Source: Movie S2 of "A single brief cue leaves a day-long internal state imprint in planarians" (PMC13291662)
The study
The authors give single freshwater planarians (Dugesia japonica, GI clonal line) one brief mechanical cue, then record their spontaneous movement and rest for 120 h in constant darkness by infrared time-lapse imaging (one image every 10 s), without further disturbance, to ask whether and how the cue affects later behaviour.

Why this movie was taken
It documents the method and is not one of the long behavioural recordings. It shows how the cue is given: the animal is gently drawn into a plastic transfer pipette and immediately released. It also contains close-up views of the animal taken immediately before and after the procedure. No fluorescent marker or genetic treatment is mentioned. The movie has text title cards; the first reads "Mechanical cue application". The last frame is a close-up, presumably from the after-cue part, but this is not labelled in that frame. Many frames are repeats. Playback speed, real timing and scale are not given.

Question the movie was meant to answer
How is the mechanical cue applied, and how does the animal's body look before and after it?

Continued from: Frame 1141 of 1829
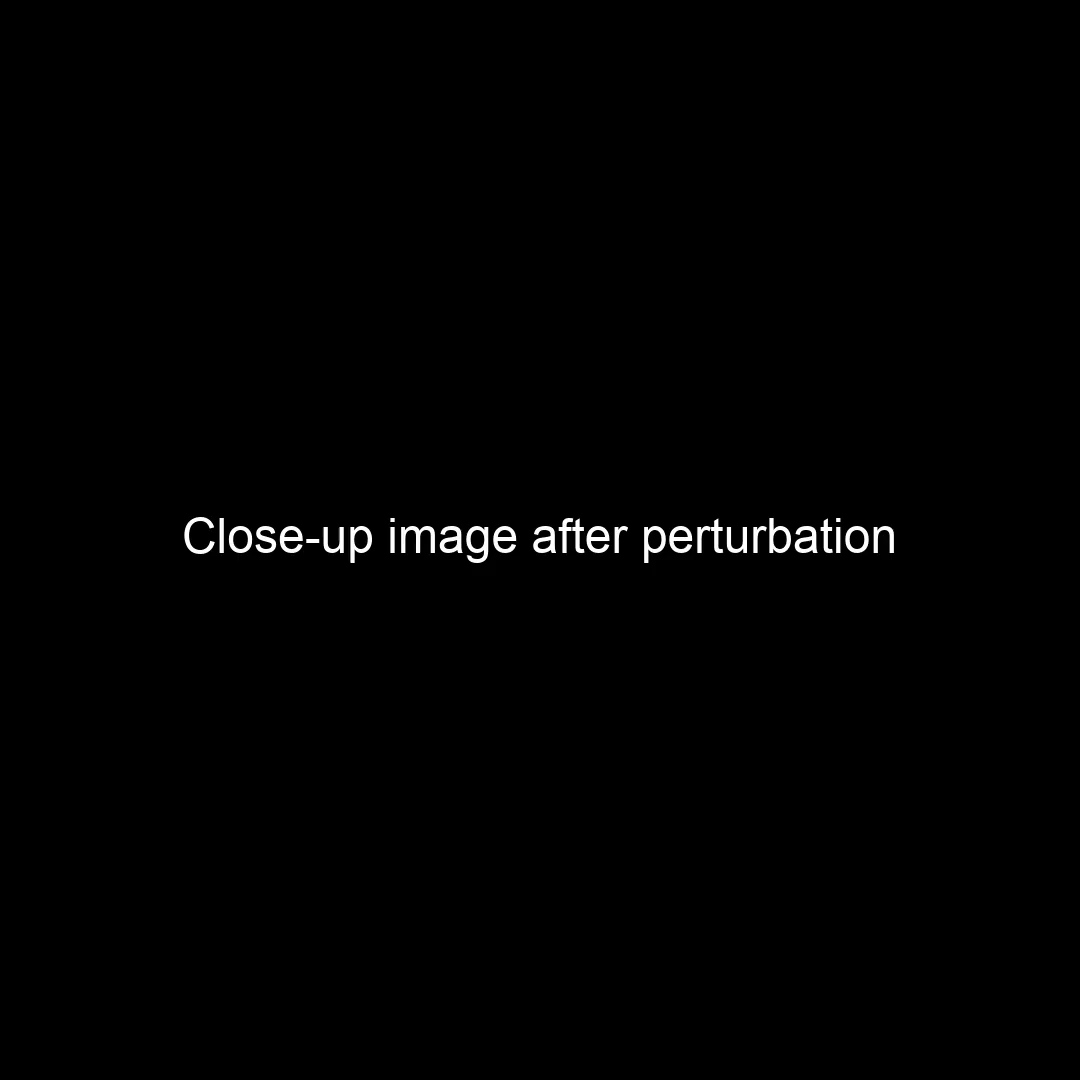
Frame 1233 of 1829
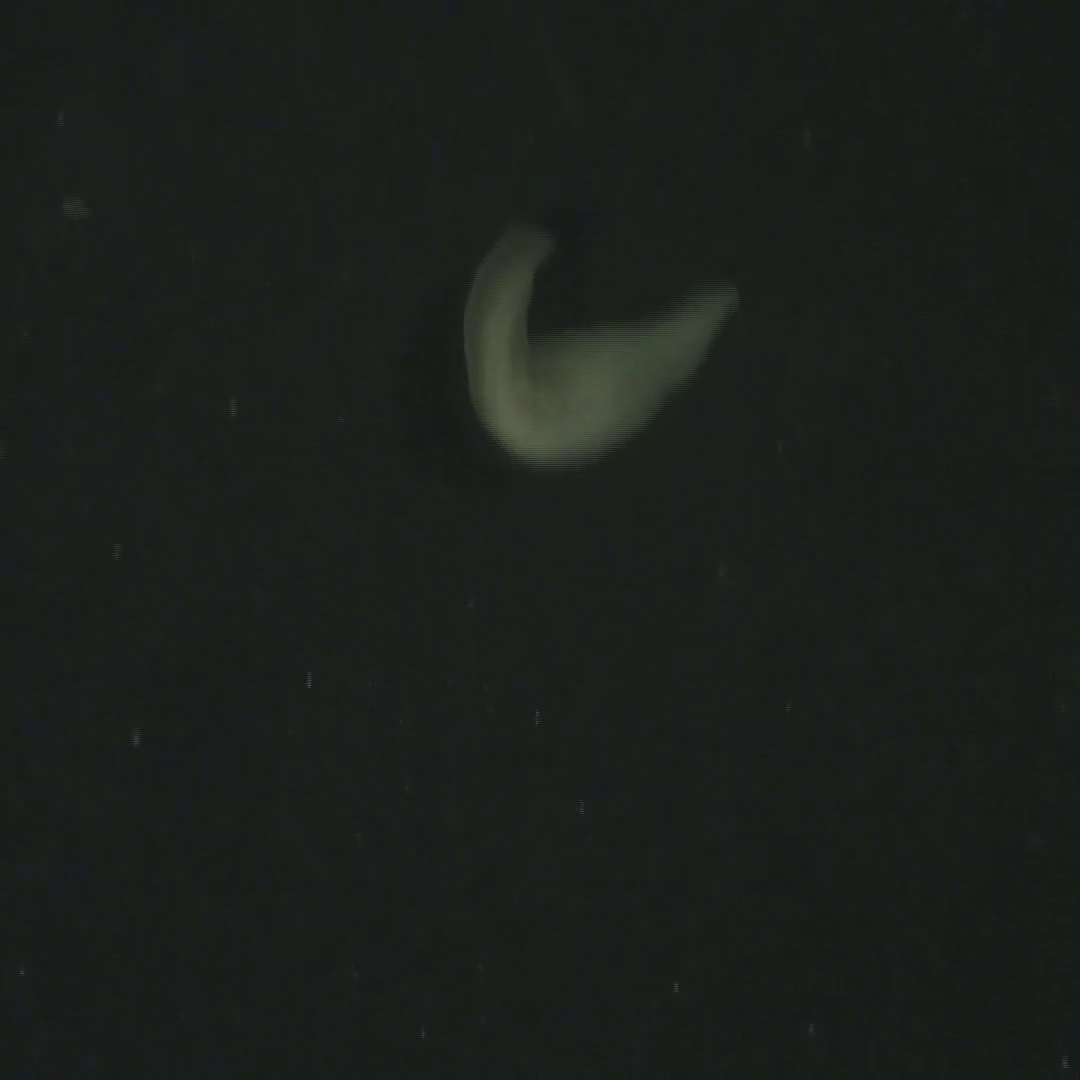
The planarian is still in, or just leaving, its muscular response to the cue: the body is folded near mid-trunk into a tight U, far beyond the shallow steering arcs of the baseline. Longitudinal muscles along the inner side are probably strongly shortened. Along its curve the body is only about four times longer than its widest part, against about six before, which fits partial shortening, although foreshortening could contribute.

One arm is narrow with a pale ridge while the other is broad, so the flat body is probably also twisted, perhaps by diagonal muscles as it rights itself after tumbling. Passive folding by leftover flow remains possible, because the specks smear too and the worm's own motion cannot be separated from that of the field.

No gap in the margin or extruded pharynx is evident. Eyespots and auricles cannot be made out, so head and tail are uncertain; the ventral side may face up, or blur may hide them. Damage therefore cannot yet be excluded.

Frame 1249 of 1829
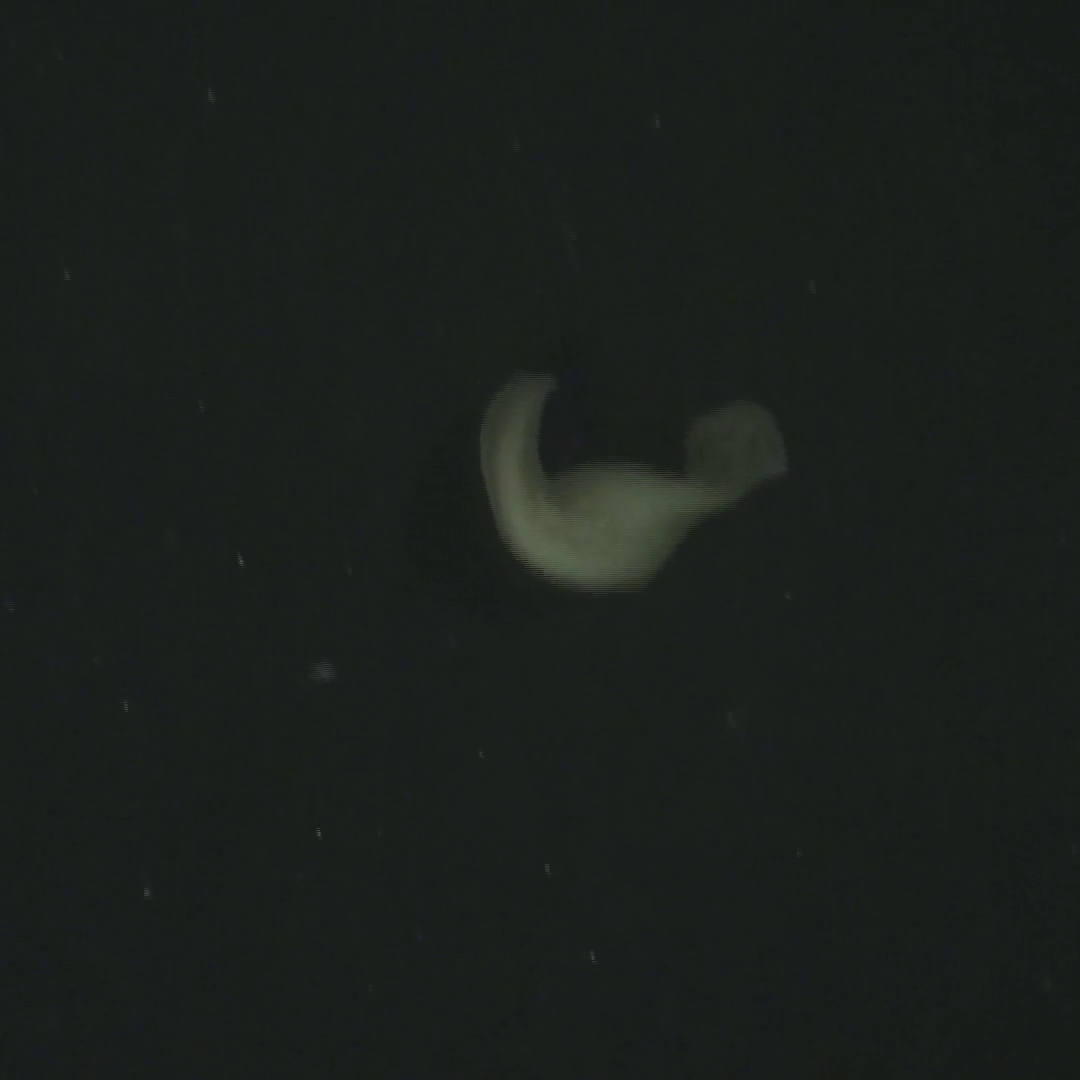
The planarian is probably starting to right itself, as one end twists over and spreads flat while the trunk stays curled. The previously tapered arm opens at its tip within a few frames into a thin, rounded lobe, then enlarges more gradually beyond a narrow neck. The lobe looks darker than the trunk, which suits its pigmented dorsal side facing up while the paler ventral side of the trunk still does. Diagonal and longitudinal muscles could produce this twist, with the spread end ready to grip the floor by its cilia and mucus. A thin, relaxing edge lit differently would look similar.

The other arm and the spreading end keep nearly the same places relative to most specks, so the apparent shift is mainly of the field. That weakens my earlier idea of passive folding by flow.

The lobe is probably the head, though no eyespots confirm it. Its terminal position argues against an extruded pharynx, and no tear is evident.

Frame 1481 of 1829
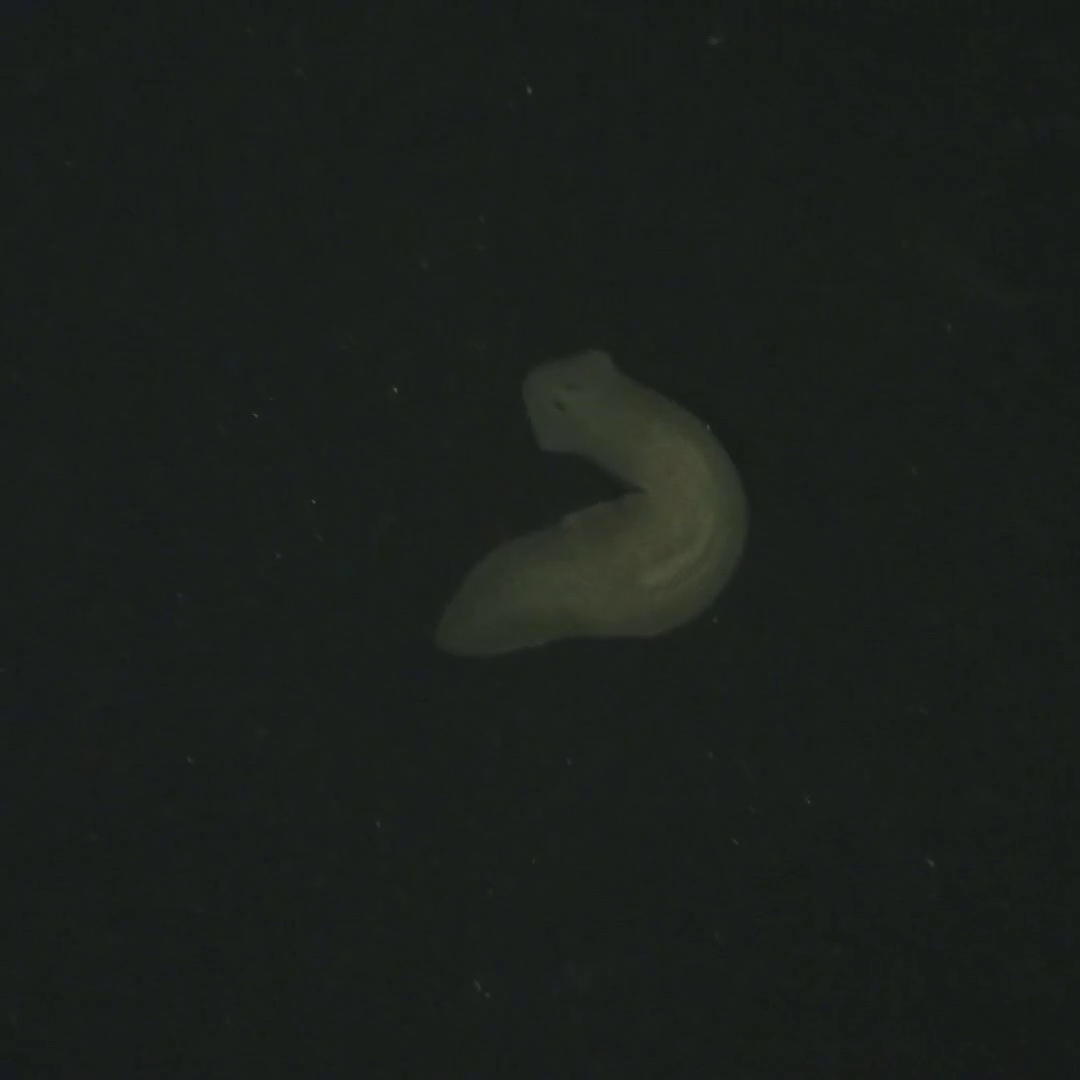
The planarian completes its righting from head to tail, then shortens again and turns sharply. Eyespots and auricles now confirm the spread lobe as the upright head. The twist passes from the neck through the trunk to the tail, and the paler underside disappears behind it. The righted front probably grips the floor with cilia and mucus while diagonal and longitudinal muscles roll each following region over.

The worm extends into a gentle curve, but then loses roughly a third of its length and its head blunts. Next the head swings back toward the tail, folding the front trunk while the body stays short and broad. Inner longitudinal muscles are probably contracting strongly, unlike in the shallow baseline turns. Lingering arousal from the cue, light avoidance or spontaneous searching could cause this.

The pharynx remains retracted in mid-trunk. The small notch in the inner margin is probably a compression fold; no gross wound or lost tissue is evident.

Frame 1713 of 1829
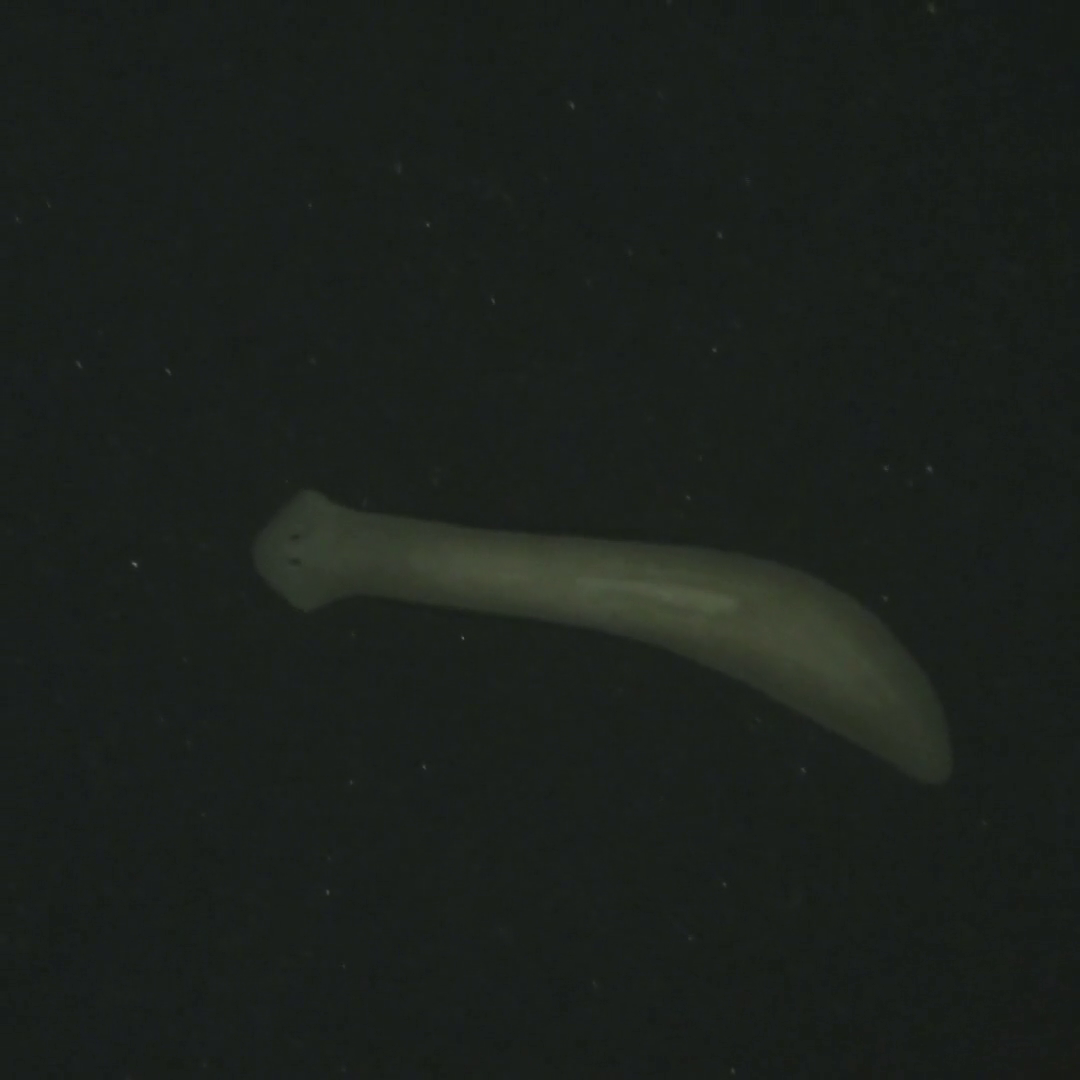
The planarian comes out of its contracted fold, glides off, then pauses to raise its head before stretching along a new heading. At first its tail stays planted while the front lengthens and leads away, so unfolding begins as extension, probably as the inner longitudinal muscles relax. The tail then sets off too, and the bend passes back through the pharynx region to the tail until the trunk is nearly straight. Specks slip past, so ciliary thrust has probably resumed.

The forward glide then stops. The neck narrows and paired shadows separate from the head and front trunk, showing that they have lifted off the floor while the tail stays almost in place. The raised head swings to a new heading and comes down, and the front slims and reaches forward. This is the same pause, head raise and stretch seen before the cue, here with a smaller part of the body lifted. It is probably searching rather than escape. The worm ends nearly half again as long as when folded and about six times longer than wide, as before the cue.

The inner notch vanishes as the fold opens, which supports compression rather than a wound. Eyespots, auricles, retracted pharynx and smooth margins match the baseline, so no gross damage is evident, though microscopic injury or altered neural state would not show.

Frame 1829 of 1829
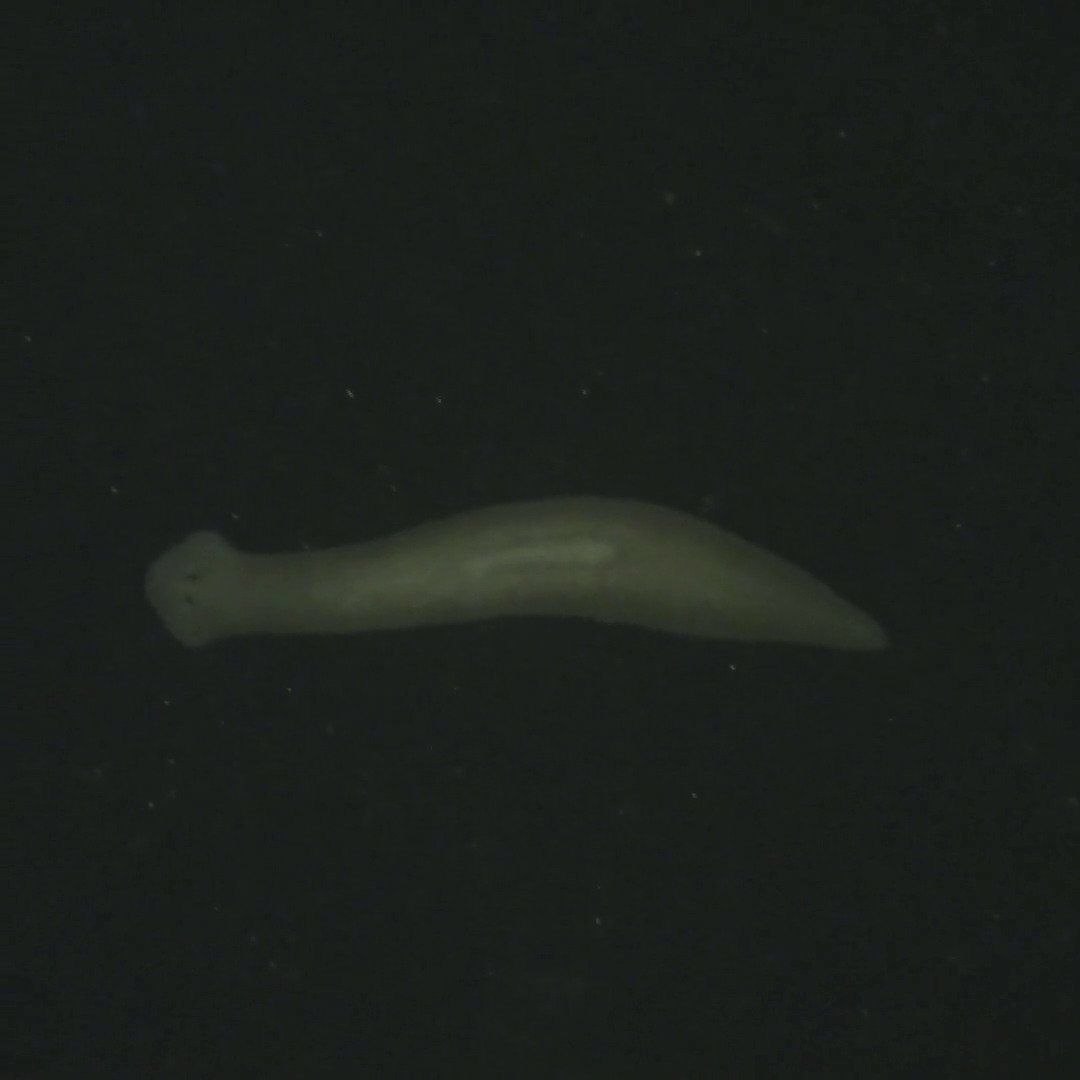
The planarian completes its stretch, glides on and steers with the same head-led turns it used before the cue. For the first third of the interval its tail stays almost in place while the head keeps advancing, so the body grows roughly 15% longer and slims. The rear then glides up from behind, the bend left from the last turn runs off the tail, and the body eases back to about its starting length. The baseline worm made the same single stretch and catch-up after lowering its head, so this is not a repeating shortening wave. The head swings to the same side again, and the curve travels through the neck into the pharynx region while the tail still follows the old heading. Ciliary thrust probably drives the advance, with longitudinal muscles on the inner side relaying the bend. The tight folding seen earlier was therefore transient within this clip.

Eyespots, auricles, the retracted pharynx and smooth margins remain intact to the end. The cue thus provokes strong deformation and a brief muscular response without gross wounding. Any later change in movement or rest is more likely to arise from altered neural or physiological state than from obvious injury, but microscopic damage and lasting effects lie beyond this movie.

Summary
The planarian glides, probably on ventral cilia, while body-wall muscles steer it and produce stronger responses to mechanical input. Real timing is not given, so times are frame numbers. Before the cue the worm glides, extended, at about 1% of a body length per frame, and neither the pipette's approach in air nor its entry into the water (about 329) evokes a visible response. Its glide stalls as water enters the tip (about 345), and it is gone from the floor by 353. It is expelled at about 417, contracted and tumbling, rights itself with a twist that runs from head to tail (about 465–525), relengthens, and glides at its earlier pace by 597–745.

The close-ups give more detail. Before the cue the worm glides, pauses to raise its head and front trunk off the floor, stretches, and makes shallow head-led turns (841–1137). After the cue, following a cut of unknown length, it is folded and twisted (1233), rights itself from head to tail, then shortens and folds again with its tail in place (1249–1481). It re-extends, pauses to raise its head once more, and returns to shallow turns (1481–1829). Touch- and flow-sensitive neurons probably triggered the contractions, but no neural activity was recorded.

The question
The movie answers how the cue is applied clearly, in outline: a pipette enters the water near the tail (329–333), draws the worm in with water (349–353), holds it for roughly 60 frames, and expels it (413–417). Suction strength and real duration remain unknown.

It answers how the body looks well for gross form. Before the cue the worm is extended, with eyespots, auricles, retracted pharynx and smooth margins (841–1137). Afterward it is folded and twisted (1233–1249), but by 1713–1829 the same features are present and proportions are similar. Gross wounding is not evident; microscopic injury cannot be excluded. The movie does not confirm that the close-ups show one animal, and cannot test lasting behavioural effects.

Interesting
First, the worm did not visibly react when the tip entered the water, yet was contracted on release. In other work this species contracts when its tail region is stimulated (PMC11879593), and a related planarian shortens to water currents (PMC12132226), so shear, contact and confinement are all candidates. I am fairly sure of the contrast, less so of the cause. Each stimulus alone could be compared in high-speed recordings.

Second, righting travelled from head to tail in both the dish view and the close-up. The head may grip first and organise the roll, although muscle mechanics could suffice. I am confident of the sequence. Headless fragments, or worms with locally impaired cilia, could be filmed after being turned over.

Third, the worm shortened by about a third and folded again after righting, more tightly than in its baseline turns. This could be lingering arousal, light avoidance or spontaneous searching, and I have low confidence in any cause. The pause, head raise and stretch, by contrast, occurred both before and after the cue, so the cue is not needed to produce it. Many cued and uncued worms could be filmed under infrared, including worms turned over without aspiration, and their shortening, curvature and head raises scored.

